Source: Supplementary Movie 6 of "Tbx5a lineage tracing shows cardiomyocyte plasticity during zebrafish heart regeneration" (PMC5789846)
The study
The authors use genetic lineage tracing with tbx5a regulatory sequences to follow groups of heart muscle cells in zebrafish, and a drug-inducible system to kill one group in the larval ventricle.

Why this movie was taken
It compares living hearts with and without the drug. All larvae are tbx5a:CreERT2; vmhcl:loxP-tagBFP-loxP-mCherry-NTR, given 4-OHT from 24 to 48 hours postfertilisation. This makes ventricular muscle cells of the tbx5a lineage express mCherry and nitroreductase (NTR); other ventricular muscle cells keep tagBFP. Metronidazole (Mtz) is meant to kill NTR-expressing cells. Four greyscale panels: top two, controls (-Mtz); bottom two, larvae given Mtz from 4 to 7 days postfertilisation (+Mtz). No marker colours are shown. Lateral views, head to the left, imaged at 7 days postfertilisation with a 20x objective. Panels may differ in clip length: the top-left one is black in the last frame. Frame interval and scale are not given, and no structures are labelled.

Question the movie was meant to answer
How do the ventricles move in the two groups at the end of the treatment period?

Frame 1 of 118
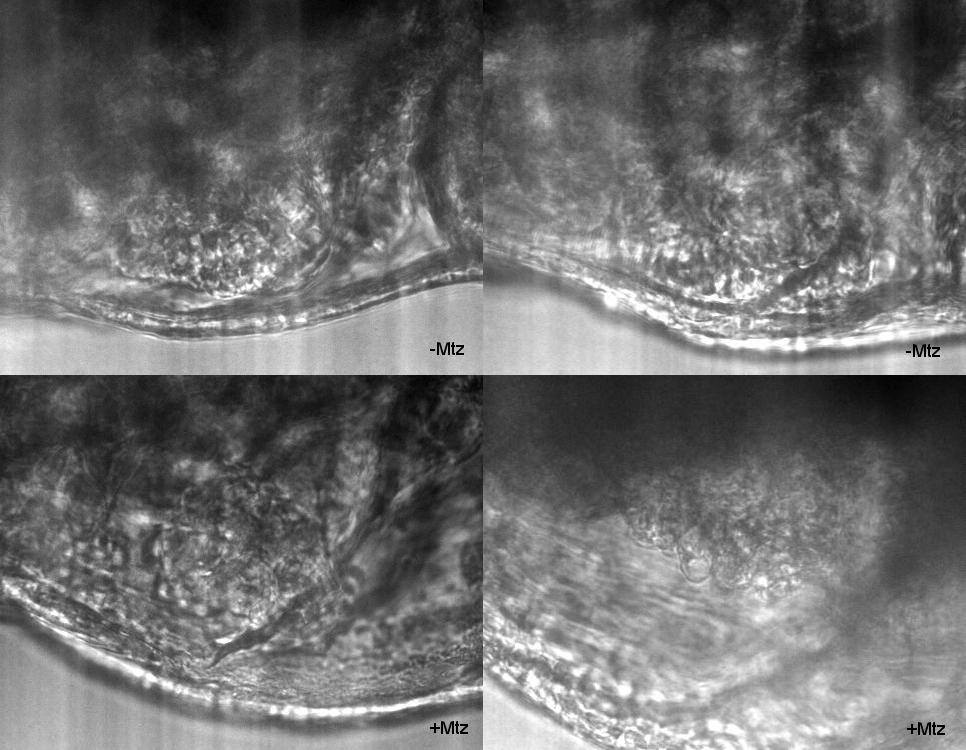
The larval heart pumps through two chambers: the atrium fills the ventricle, and the ventricle ejects blood toward the gills through the outflow tract. In other work on zebrafish hearts, a pacemaker wave crosses the atrium, pauses at the atrioventricular canal, then sweeps the ventricle, whose outer wall and inner muscle ridges (trabeculae) shorten together. The experiment asks what remains of that pumping when part of this muscle is targeted. Nitroreductase converts Mtz into a toxic product inside tbx5a-lineage ventricular cells, while tagBFP-expressing cells should be spared. Surviving muscle might still contract, but with less force, or unevenly if dead cells interrupt conduction.

After three days of treatment, or none, the controls hold a ventricle, probably the coarse-textured mass whose rounded ventral border lies close to the body wall, especially clear in the first control. The texture fits trabeculated muscle and blood, although transmitted light cannot identify lineage. In one treated larva, the probable ventricle lies far from the ventral wall and has small rounded protrusions at its edge. Pericardial swelling and a shrunken ventricle with damaged cells could explain this, but so could tilt or focal depth. The other treated heart is poorly outlined. A single frame shows neither beat phase nor contraction.

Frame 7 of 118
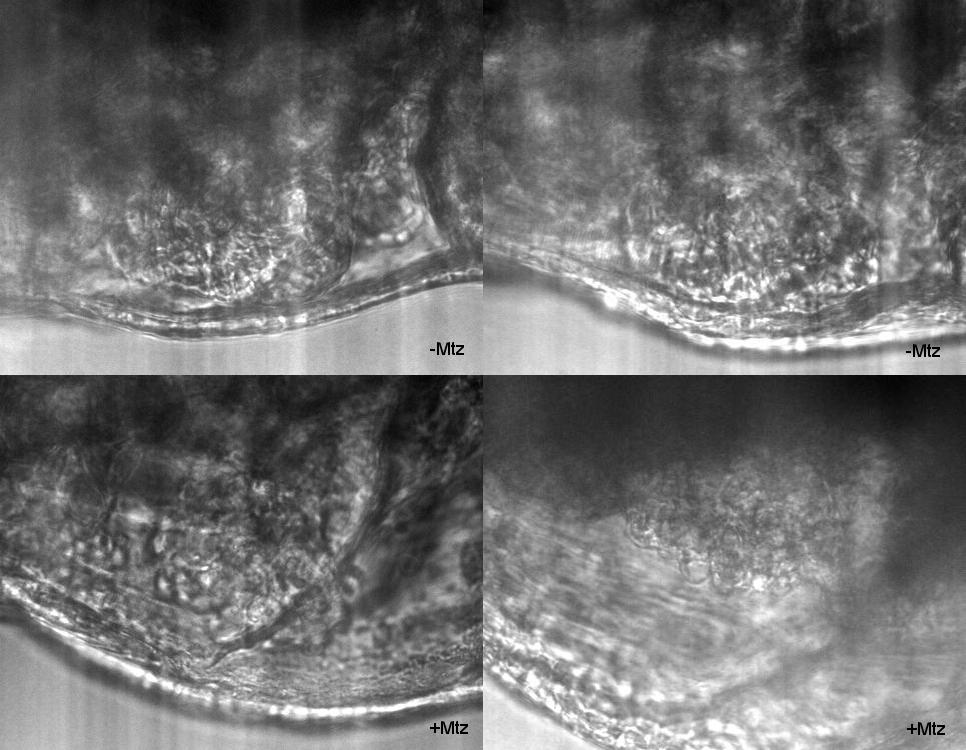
The first control's ventricle is filling. Its muscle relaxes from about frame 3, and late in the interval the thin tailward wall bulges quickly toward the back of the pericardial space while the coarse texture shifts from beads to streaks. Over the same frames a darker textured chamber behind it draws dorsally and uncovers clear pericardial fluid, so this is probably the atrium emptying into the ventricle. In other work on zebrafish larvae, the two chambers alternate and ventricular filling depends mainly on atrial contraction (PMC8771564). The second control is further along: its ventricle widens quickly until about frame 4, then begins to contract.

The first treated heart also moves. Its tailward border swings outward late in the interval, closing part of the dark notch behind it, so this heart is probably filling too. The second treated heart is not still: over frames 5 to 7 its textured mass is drawn quickly toward the head, carrying its surface protrusions along. The mass is displaced more than it narrows, which fits weak ventricular shortening, although a pull from another chamber could add to it.

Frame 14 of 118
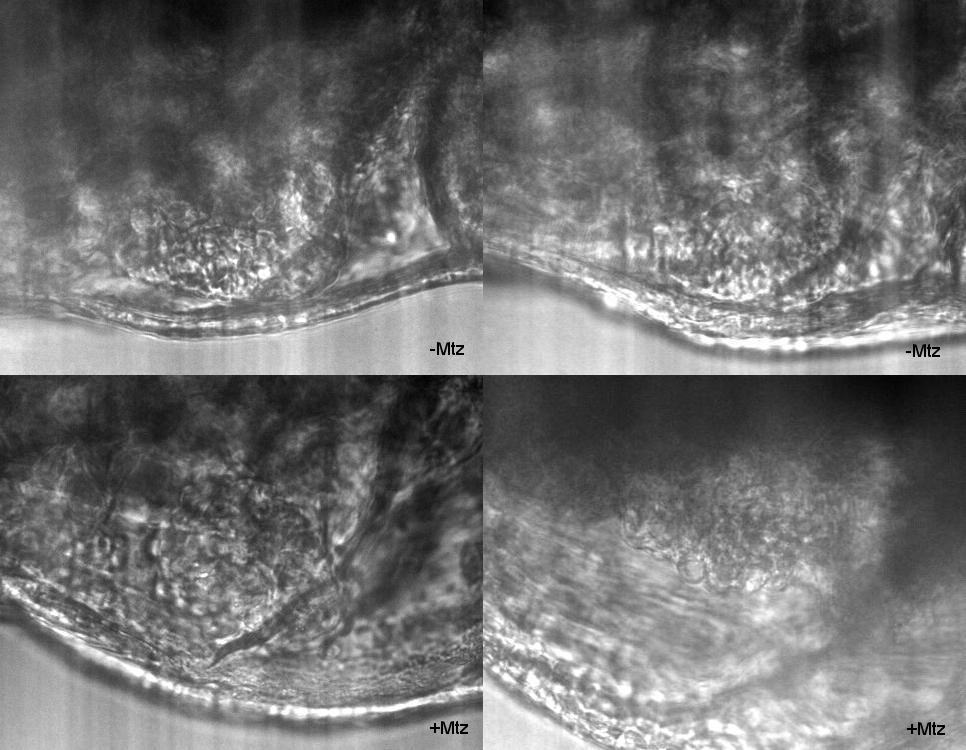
All four hearts are contracting at some point in this interval. The second control has been in systole since about frame 4: its tailward border pulls in, and a dark cleft opens between the main mass and a ventral lobe that moves with it, so both are probably ventricle. The first control stays nearly full until about frame 11, then draws in from both head and tail sides, its streaks packing into denser beads. Inward movement from opposite sides is hard to explain by tugging alone, which supports calling this mass the ventricle. The darker chamber behind it starts to spread ventrally again, as expected of an atrium refilling while the ventricle ejects.

The first treated heart turns from filling to contraction at about frame 10. Its rounded border pulls away from the tailward wall and the dark notch beside it reopens. The second treated heart continues its headward movement, slowing until about frame 13. Its protrusions keep their arrangement because they ride on the moving surface. The texture contracts only a little, so its muscle still responds but probably shortens weakly.

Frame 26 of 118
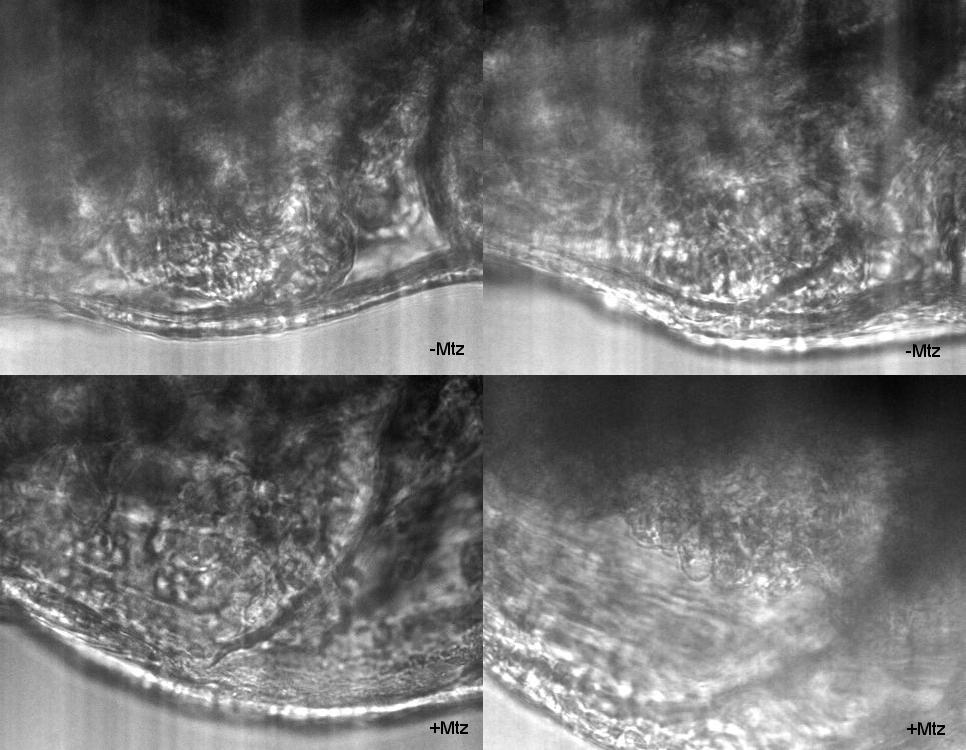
The first control completes systole and starts refilling, closing one full beat. Its ventricle keeps shortening until about frame 21, when the trabecular texture is packed into a compact, beaded cluster and its ventral border has lifted off the body wall. The muscle then relaxes quickly: by frame 26 the beads have stretched into streaks and the thin tailward wall bulges out as it did near frame 7. The darker chamber behind draws dorsally at the same time, so atrial emptying probably drives this filling. The second control stops shortening at about frame 17 and recoils partly. It then pauses with its cleft still open, and begins a faster outward movement only at the end.

The first treated heart draws in slowly until about frame 22, then its tailward border swings out and narrows the dark notch by frame 26. This repeat suggests rhythmic beating. The second treated heart relaxes slowly tailward after about frame 14, then its head-side edge and protrusions jump outward over frames 24 to 26. A slow recoil followed by a fast step resembles the second control and could be passive relaxation followed by filling from an atrium.

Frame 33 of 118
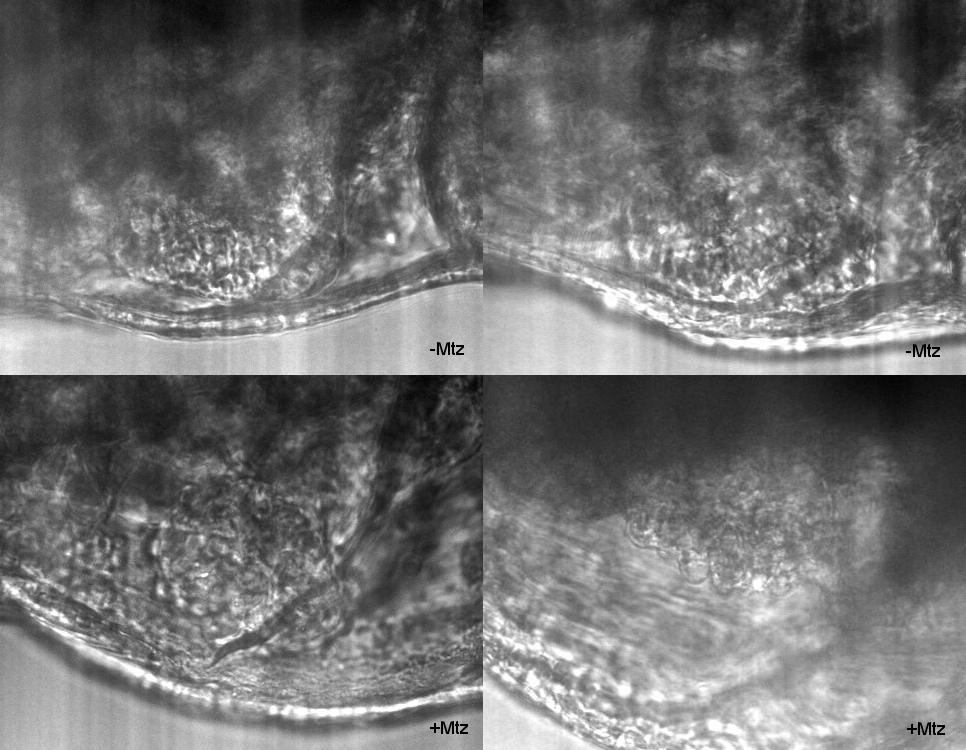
Three of the ventricles fill, and all four hearts then begin a new contraction. The first control's ventricle is full until about frame 29, then the trabecular texture packs from streaks back into beads and the thin tailward wall withdraws by frame 33, one beat of roughly 19 frames after the last. In the second control, the cleft fills with texture over frames 27 to 28 as the ventricle completes a fast filling step, probably driven by its atrium. It is fullest near frame 30 and already shortening by frame 33. Its previous contraction began near frame 4, so its beat lasts about 26 frames.

The first treated heart repeats its earlier sequence: its tailward border is furthest out near frame 28, then draws in while the dark notch reopens, with a period close to the first control's. The second treated heart rests in its outward position until about frame 30, then is pulled quickly headward over frames 31 to 33. The same step occurred at frames 5 to 7, so this heart also beats, about every 26 frames like the second control. Its pacemaker and some of its muscle therefore still work, although the mass narrows little.

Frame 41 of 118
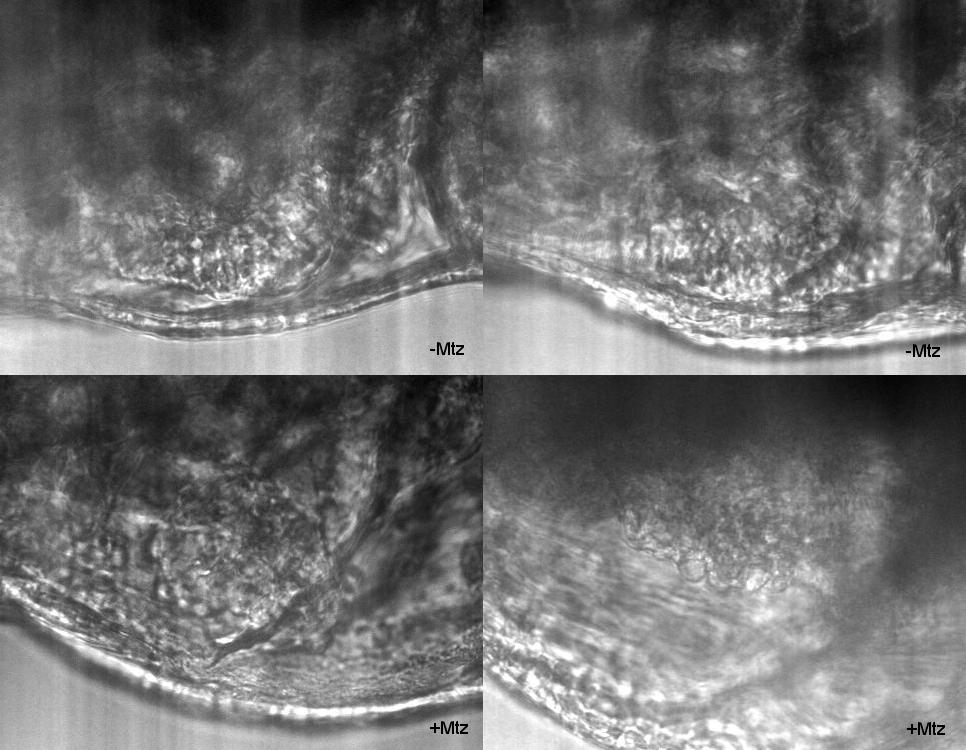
Ventricular systole now overlaps in all four hearts. The first control's ventricle shortens steadily until about frame 40: its beads pack tighter, its ventral border lifts off the body wall, and the darker chamber behind it spreads ventrally into the pericardial space, probably as the atrium refills. The second control contracts over nearly the same frames. The dark cleft reopens by frames 34 to 36 and the trabecular texture packs into tighter beads. Neither ventricle snaps shut and holds. Shortening slows gradually, as expected if the muscle keeps shortening while blood is ejected.

The first treated heart draws in slowly until about frame 40 with its notch open, a movement of the same duration but much smaller than the controls'. The second treated heart moves headward at a falling speed until about frame 39, then begins to drift back. Its protrusions move with the surface while keeping their order. In both treated hearts the tissue texture is compressed only slightly, so surviving muscle contracts but probably displaces little blood.

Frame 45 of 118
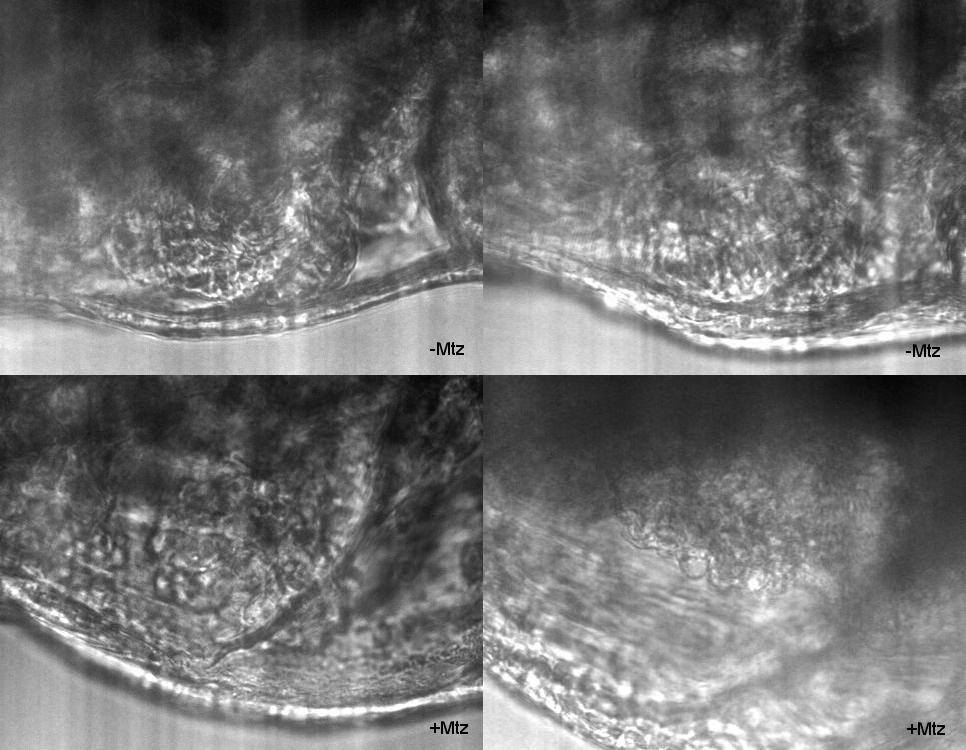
The first control's ventricle refills as its atrium empties. The thin-walled bulge expands tailward quickly over frames 43 to 45, and the coarse trabecular mass beside it loosens from beads into streaks with little delay. The darker chamber behind draws dorsally over the same frames. Because the bulge and trabeculae swell together while the chamber behind shrinks, the bulge is best read as tailward ventricular wall and the chamber behind as the probable atrium. Blood entering near the atrium would stretch the tailward wall first. The second control is earlier in its cycle: it stops shortening at about frame 43 and starts a partial, elastic recoil, with its cleft less sharp but not closed.

In the first treated heart, the tailward border swings out and narrows the dark notch to a line, 19 frames after frame 26. Pacemaking therefore persists at nearly the first control's period, although this motion cannot show how strongly the ventricle ejects. The second treated heart relaxes slowly back tailward. Its outline barely changes because it is between beats, and it should not be read as stillness.

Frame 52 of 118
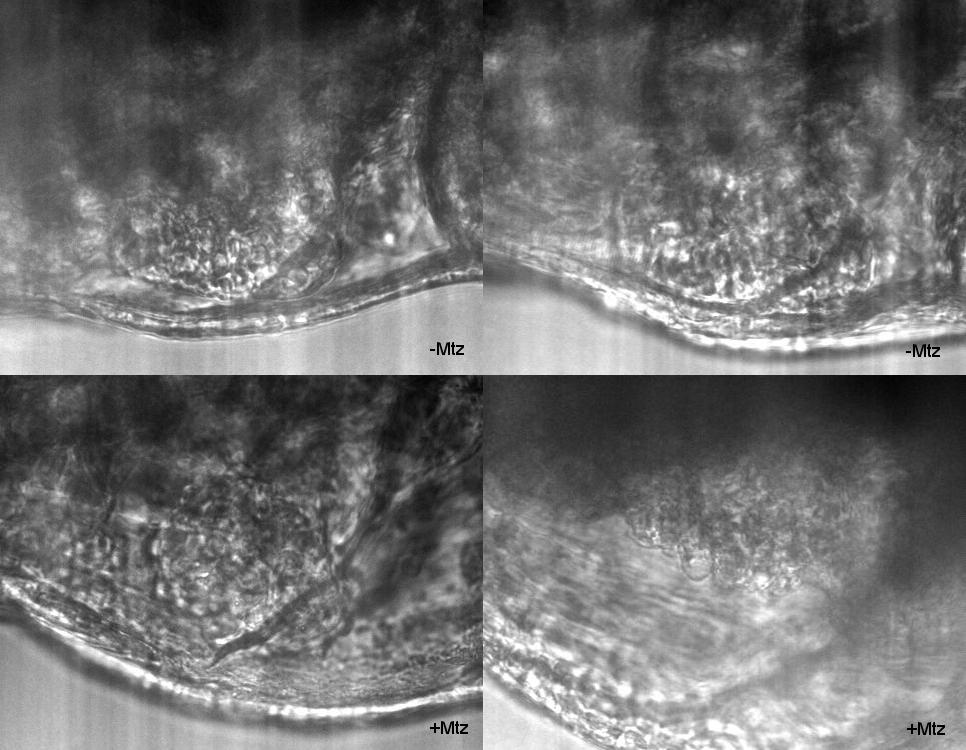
The first control's ventricle reaches full size near frame 47 and starts its third contraction. Its trabecular texture stays loose and streaked and the thin-walled tailward bulge swollen until about frame 50. Over frames 51 and 52 the bulge withdraws and the streaks pack into beads, the phase seen 19 frames earlier at frame 33. The shared timing fits one ventricle shortening along its length. The second control does the opposite: after its slow recoil it pauses with the cleft open, then from about frame 51 spreads quickly tailward as the ventricle takes in blood. The last such filling step came 25 to 26 frames earlier, so its beat is slower than the first control's.

In the first treated heart, the tailward border is furthest out near frame 47, then draws in and the dark notch widens, so regular beating continues. The second treated heart steps outward again over frames 50 to 52: its head-side edge moves back, its ventral protrusions push out and its texture darkens. This is the same filling step seen 26 frames ago, so its rhythm is slow but regular.

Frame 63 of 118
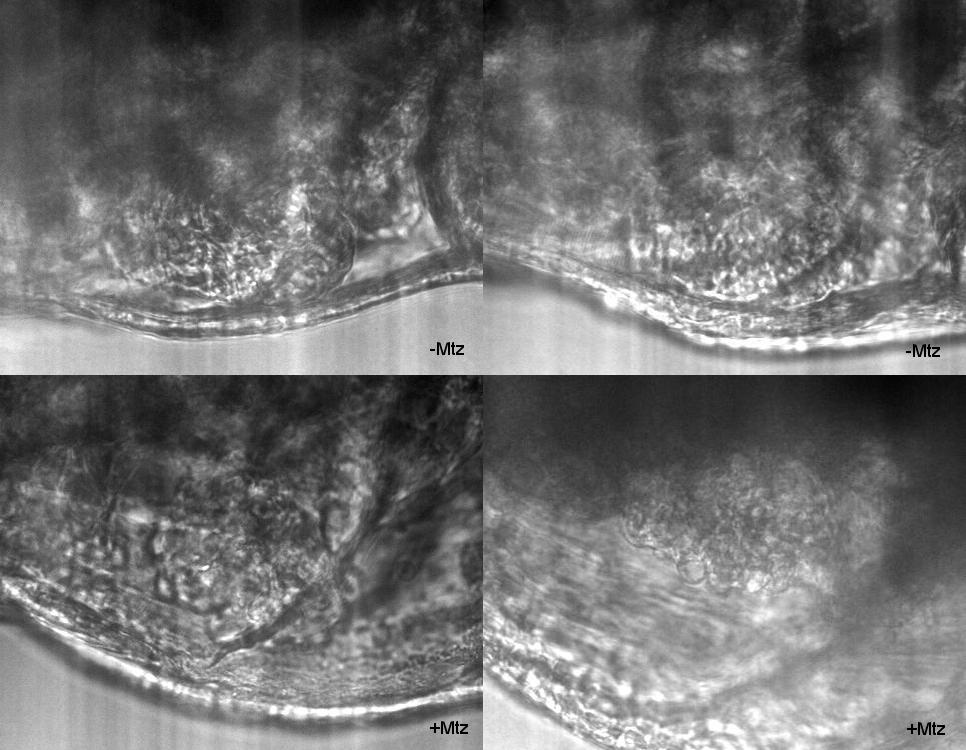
The first control completes another contraction and begins to refill. Its ventricle shortens until about frame 58 with the tailward bulge small, while the probable atrium behind it spreads ventrally. By frame 63 the thin ventricular wall has moved out again as that atrium draws dorsally, 19 frames after the same phase last beat.

In the second control, the ventricle is fullest around frames 53 to 57: its ventral lobe spreads and the cleft fills with texture. It then contracts, the lobe withdrawing and the dark cleft reopening by frames 59 to 60. Lobe and main mass enlarge and shrink together, while paler tissue further tailward does the reverse and is the better candidate for the atrium.

The first treated heart draws in until about frame 59, and by frame 63 a rounded fold stands out between its notch and the tailward wall, probably atrial tissue near its fullest before the next ventricular filling. The second treated heart stays in its outward position until about frame 56, is pulled quickly headward over frames 57 to 59, and slows. This is its third such beat, each about 26 frames apart. Its texture is compressed by only about 7%, far less than in the controls.

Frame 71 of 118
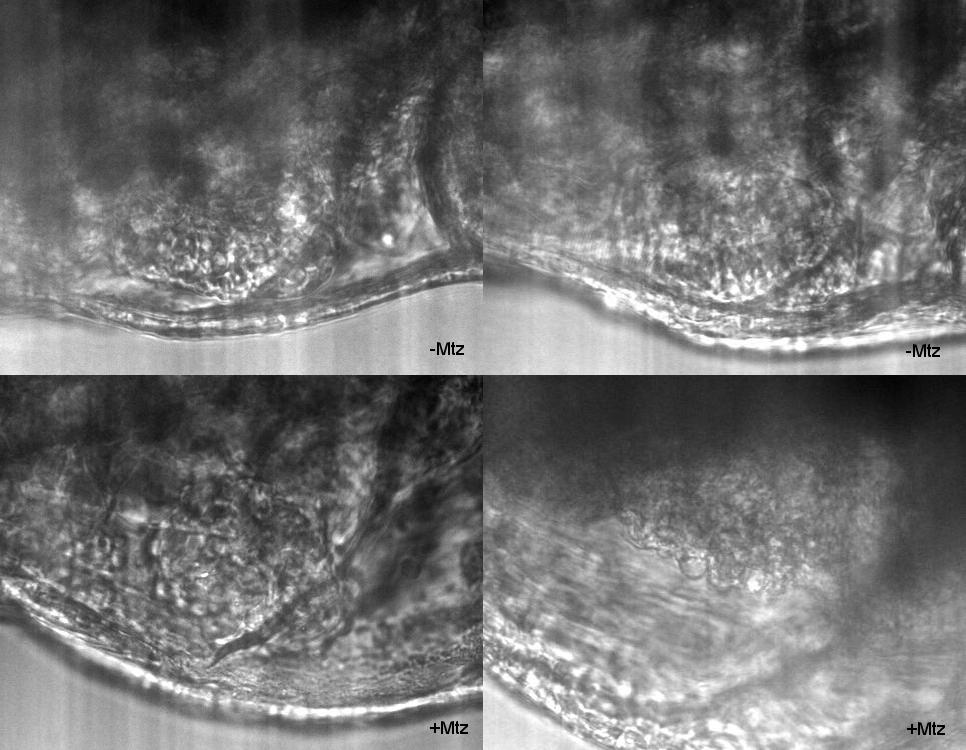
The first control begins its fourth contraction, 19 frames after the third, so its pacemaking remains regular. Its ventricle is fullest at about frame 65, and through frame 67 its trabecular texture stays loose and the thin-walled tailward bulge swollen. Between frames 68 and 71 the head-side border pulls in, the trabeculae pack into beads and the bulge shrinks. Both ends withdraw almost together, as expected if mass and bulge belong to one ventricle. The second control reaches its smallest size near frame 68, rounder and more compact, then starts its slow recoil.

In the first treated heart, the tailward border swings out around frames 64 to 66 and closes the notch, then draws in over frames 69 to 71 as the notch reopens, again 19 frames after the last time. The head-side and ventral parts of this mass hardly move, so contraction is strongest, or best seen, toward the dorsal tailward side. The second treated heart finishes its headward movement near frame 65 and relaxes slowly, which explains its quiet outline here.

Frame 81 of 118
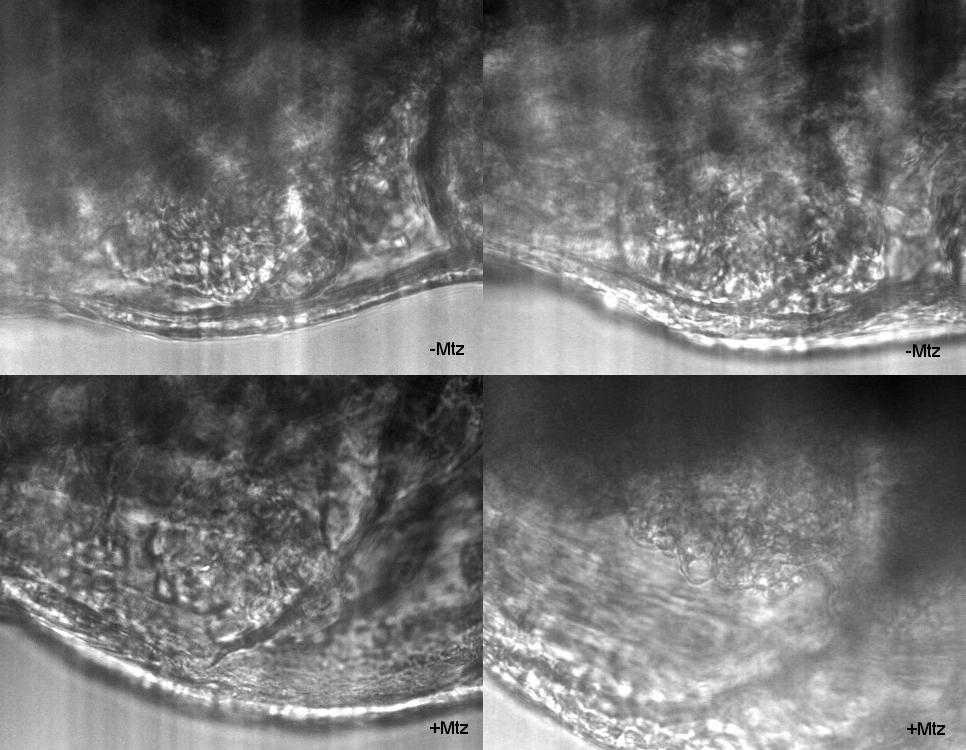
The first control shortens until about frame 77 and then refills. Its trabecular texture is packed into beads from about frames 73 to 79 while its ventral border lifts off the body wall. By frame 81 the thin-walled tailward bulge has swollen again and the probable atrium behind it has begun to draw dorsally, about 18 frames after frame 63. The tailward wall moves slightly before the trabeculae loosen, perhaps because it lies nearest the atrial inflow. The second control pauses after its recoil until about frame 76, then spreads quickly tailward as its texture loosens into streaks. It is full by about frame 80, and the fast step is probably driven by its atrium.

The first treated heart keeps its dark notch open until about frame 79, and the rounded fold stands out again by frame 81, on schedule.

The second treated heart takes its filling step over frames 76 to 78: the head-side edge and ventral protrusions move outward and stay there. The hazy tissue at its tail end narrows and sharpens at the same time, as expected of an atrium emptying. The sequence of chambers therefore seems intact, though the excursions are smaller than in the controls.

